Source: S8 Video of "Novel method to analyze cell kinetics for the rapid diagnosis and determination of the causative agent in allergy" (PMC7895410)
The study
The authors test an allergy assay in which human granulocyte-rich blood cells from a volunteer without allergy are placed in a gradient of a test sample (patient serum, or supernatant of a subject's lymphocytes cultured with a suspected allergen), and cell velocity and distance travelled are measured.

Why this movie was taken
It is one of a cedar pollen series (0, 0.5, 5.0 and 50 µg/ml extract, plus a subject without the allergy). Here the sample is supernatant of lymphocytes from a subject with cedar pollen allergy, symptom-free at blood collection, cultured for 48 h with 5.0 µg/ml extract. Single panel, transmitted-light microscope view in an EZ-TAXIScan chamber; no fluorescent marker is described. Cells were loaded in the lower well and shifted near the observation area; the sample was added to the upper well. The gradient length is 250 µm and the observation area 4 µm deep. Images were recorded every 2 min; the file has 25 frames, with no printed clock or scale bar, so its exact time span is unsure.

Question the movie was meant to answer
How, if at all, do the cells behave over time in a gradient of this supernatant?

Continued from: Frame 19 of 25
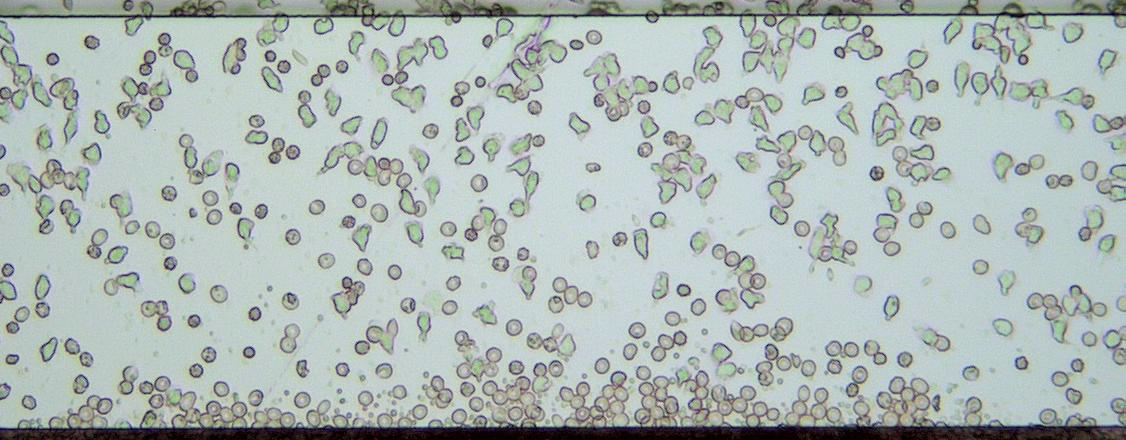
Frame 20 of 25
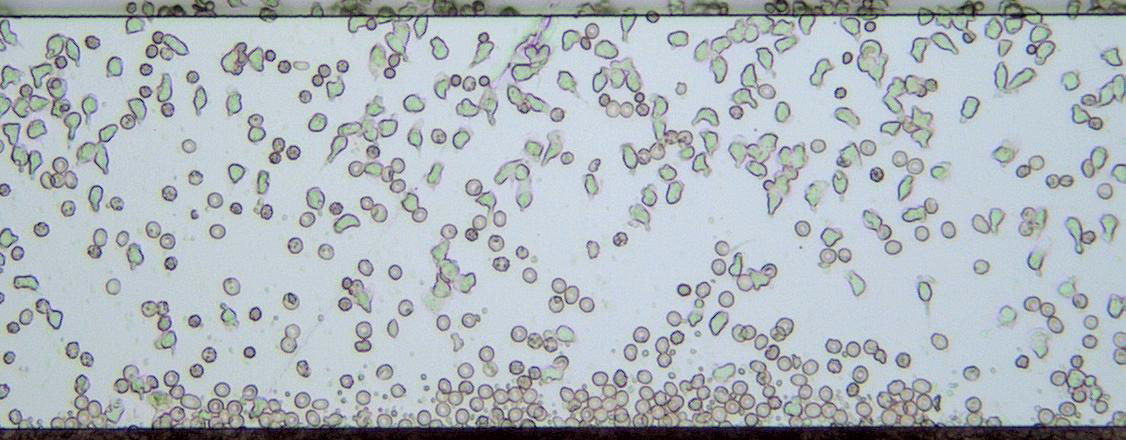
The granulocytes are still chemotaxing, and their crowds keep turning over. The clump around the upper red cells has opened, with two granulocytes now past the red cells and others spread below. Meanwhile, about eight granulocytes pack into a knot beside it, where fewer were loosely spaced. Followers probably caught slower leaders, so traffic remains the simpler reading, though attractant relay is not excluded.

Below, most of a small group around two red cells has dispersed. Likely matches moved 27–31 µm, or 13–16 µm/min, so the free pace has not clearly fallen. Both red cells stay within about 6 µm. In the dispersing clump, one red cell shifts roughly 11 µm while a crenated neighbour stays put, again favouring contact over flow.

Lower down, near the middle of the chamber's width, four or so granulocytes converge into a new group. The lower third is now mostly red cells, but a few granulocytes remain near the loading edge, so late recruitment is sparse rather than finished.

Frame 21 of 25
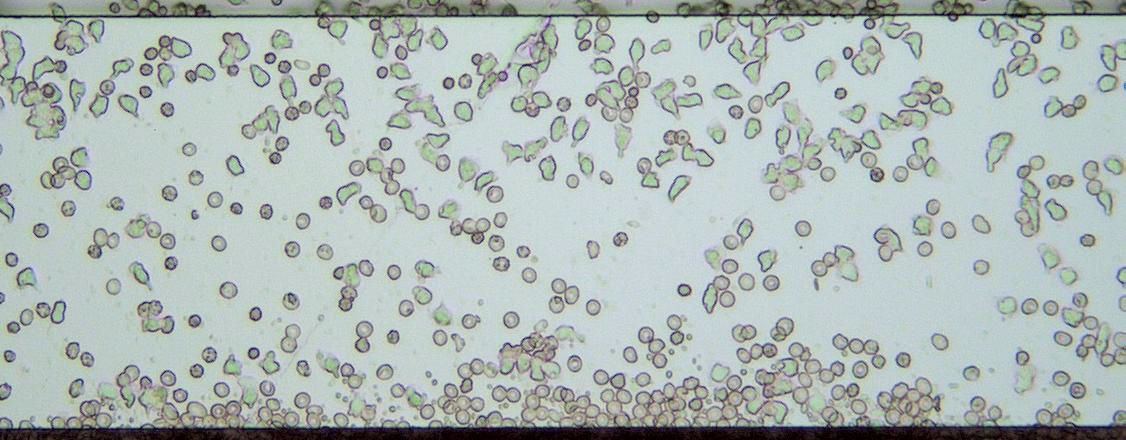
The granulocytes are still chemotaxing, and the loading side has not run dry: several granulocytes now show among the red cells there, more than a frame ago, so calling late recruitment sparse was premature. Near the centre, a compact mixed cluster of granulocytes and red cells has formed just above the edge. Emerging cells probably pushed or dragged red cells together, though aggregation is possible.

Neighbours still differ in speed. One granulocyte below mid-terrace probably advances about 18 µm, or 9 µm/min, while another wedged between red cells gains only about 2 µm. The lower group of about four has dispersed. The knot of eight nearer the sample has lost its leaders, but about four or five cells stay packed where its base was, against red cells, and looser cells at one end pack into a new knot. Turnover at the front still fits traffic, yet a base that stays put could also reflect local relay signalling.

One granulocyte squeezes between two touching red cells and probably parts them, one shifting about 7 µm upward and the other about 6 µm sideways and back, while untouched neighbours stay within 1 µm.

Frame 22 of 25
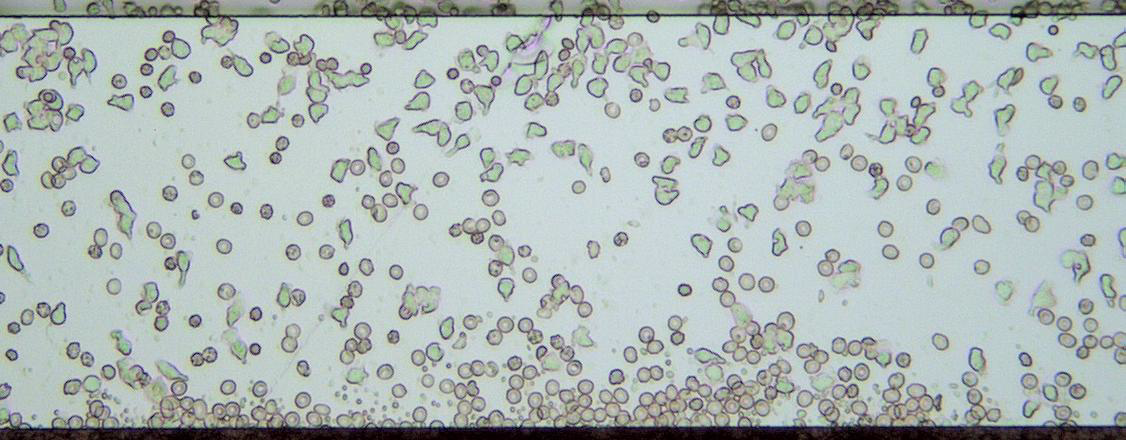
The granulocytes are still chemotaxing, and late recruitment continues: the compact cluster just above the central loading edge has opened, with its red cells largely apart again. That weakens the aggregation alternative I raised and fits emerging cells briefly jamming red cells together. Several granulocytes now lie above it, including one among the red cells there, while three or four have gathered in a new lower-terrace clump. Fresh elongated cells have also left the loading side at one end.

Nearer the sample, granulocytes pack more densely beside the fibre-like object and toward one end. Queueing could explain this, but three or four cells also stay packed against red cells where the earlier knot had its base, so attractant relay is not excluded. In the crowd at one end, a granulocyte has held a small dark, red-cell-like body inside its outline for about 4 min. It may have engulfed a red cell, which neutrophils occasionally do in blood disease (PMC9834606), though overlap in the shallow space is possible.

In mid-terrace, one granulocyte now sits between two red cells; the one behind it has shifted about 4 µm sideways and back while the one ahead stays fixed. Another red cell, touched by a granulocyte a frame ago, appears about 10 µm backward, probably shoved by its passing.

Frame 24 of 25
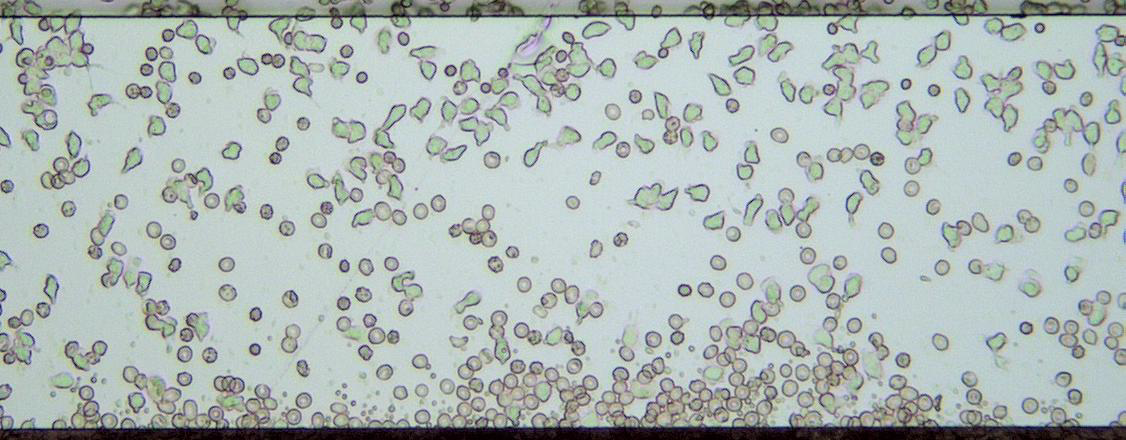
The granulocytes are still chemotaxing about 46 min in, but headway now differs by region. Three that emerge from red cells in the lower terrace probably advance 27–37 µm in each 2 min step, or 13–18 µm/min, so late cells apparently still read a usable gradient. Their neighbours differ: a pair nearby lies at nearly the same level for about 4 min, although one cell could have replaced another there. In the half nearest the sample, the average forward step has fallen to about 5–6 µm, or 3 µm/min, probably through crowding, a flatter gradient or receptor desensitisation.

The small lower-terrace clump has shrunk to about two cells, which stay beside a red cell with little headway. The crowd at one end near the sample has lasted several frames, so local relay or slow exit deserves more weight there; some of its cells trail fine strands, probably incompletely detached rears. Two rounded granulocytes in it keep a red-cell-like body within their outlines, one dark and one pale. Engulfment is likelier than chance overlap because the pairs persist, but is not proven.

Red cells in the trio's path shift sideways or backward by roughly 10 µm or more, while a lone dark cell and a nearby pair stay fixed. At the central loading edge, red cells now spread further onto the terrace, with granulocytes still among them.

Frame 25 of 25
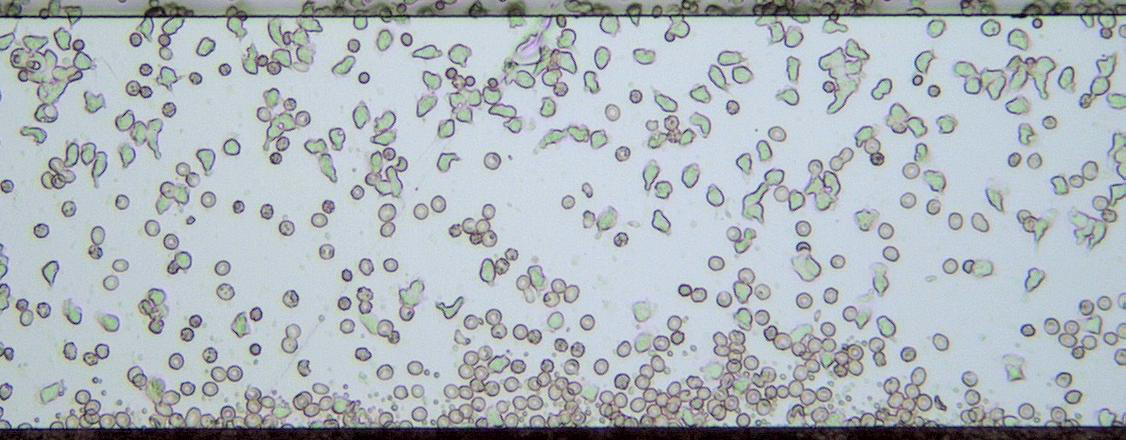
The granulocytes are still chemotaxing at about 48 min, so attraction has lasted through the movie. In the lower terrace, likely matches from the emerging trio advance about 15-16 µm, while the leader may have covered about 34 µm, or 8-17 µm/min. Their headway therefore varies, but usable guidance probably persists.

One large, thinly spread granulocyte moves about 11 µm, mostly sideways, against a red cell. That red cell shifts about 6 µm and now appears as a crescent, probably squeezed, tipped or partly overlapped; another red cell just ahead stays fixed. Such contact can divert a granulocyte as well as move the obstacle.

In mid-terrace, three granulocytes pack together among red cells. The crowd at one end near the sample persists, so slow exit or local relay remains possible there.

Overall, staggered, sustained movement toward this supernatant favours chemotaxis, but only comparison with the 0 µg/ml and non-allergic samples can link it to pollen-stimulated lymphocytes.

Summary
The donor's granulocytes act as living sensors. A cell reading an attractant gradient is expected to extend an actin-rich front toward the source and retract its rear with myosin. At 0 min (frame 1) the likely responders crowd the loading edge, while residual red cells dot the terrace. By about 6 min dozens of polarised granulocytes occupy the lower half. They reach mid-terrace by about 12 min, begin crossing the far edge by about 14 min and fill the full depth by about 16 min. Departure is staggered and continues at lower numbers through about 48 min.

The first scout covers about 15–26 µm/min. In the lower half the average forward headway stays roughly 6–10 µm/min. In the half nearest the sample it falls from up to about 10 to about 3 µm/min, although single cells there still move faster. Clumps mostly form and dissolve within a few frames, as queues would. From about 28 min (frame 15) about two-thirds of granulocytes are in the half nearest the sample, and cells accumulate at and beyond the far edge. Red cells away from granulocytes mostly stay in place, so flow cannot explain the advance. Red cells also build up at the loading edge, mainly early.

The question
The granulocytes polarise and migrate toward the supernatant for about 48 min, in a staggered but sustained way. Early directionality is clearest in frames 4–10, with aligned tails and passage between stationary red cells. Frames 11, 15 and 20 show the population shifting toward the sample, and frame 25 shows about 70% of it there with late cells emerging. This answers the behavioural question largely, favouring chemotaxis. Random spreading from one edge could contribute, and 2 min gaps make individual speeds estimates. In the companion movies, the final share in the sample half is about 13% with no extract, 44% at 0.5 µg/ml and 62% at 50 µg/ml, but about 14% at 50 µg/ml for the subject without the allergy. That supports a pollen-dependent attraction, though each condition is one movie with different cell loads, and none identifies the attractant.

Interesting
1. Granulocytes displace red cells on contact, often by 5–15 µm. Red cells within about 8 µm of a granulocyte stayed put in roughly 15–50% of 2 min steps once migration began, against about 70–99% of those farther away, and displaced ones went forward or backward almost equally often. Crawling cells probably push or drag them. I am confident of contact dependence, less so of the mechanism. Faster imaging, inert beads and different ceiling heights could test it.

2. Most clumps dissolve, but a crowd at one end near the sample lasts from about 38–40 min to the end, and some of its granulocytes hold red-cell-like bodies within their outlines. It could mean slow exit, a flatter gradient, LTB4 relay or cells arrested while engulfing red cells. I am confident it persists but unsure why. LTB4-receptor blockade, a dye-mapped gradient, labelled red cells and red-cell-depleted samples would separate these.

3. Recruitment is staggered, with some late cells moving about as fast as the early main body. Late responders could be less sensitive, a different granulocyte type such as eosinophils, or simply held back by packed cells. Timing is clear; cause is a guess. Neutrophil and eosinophil labels, purified cells and varied loading density would help.

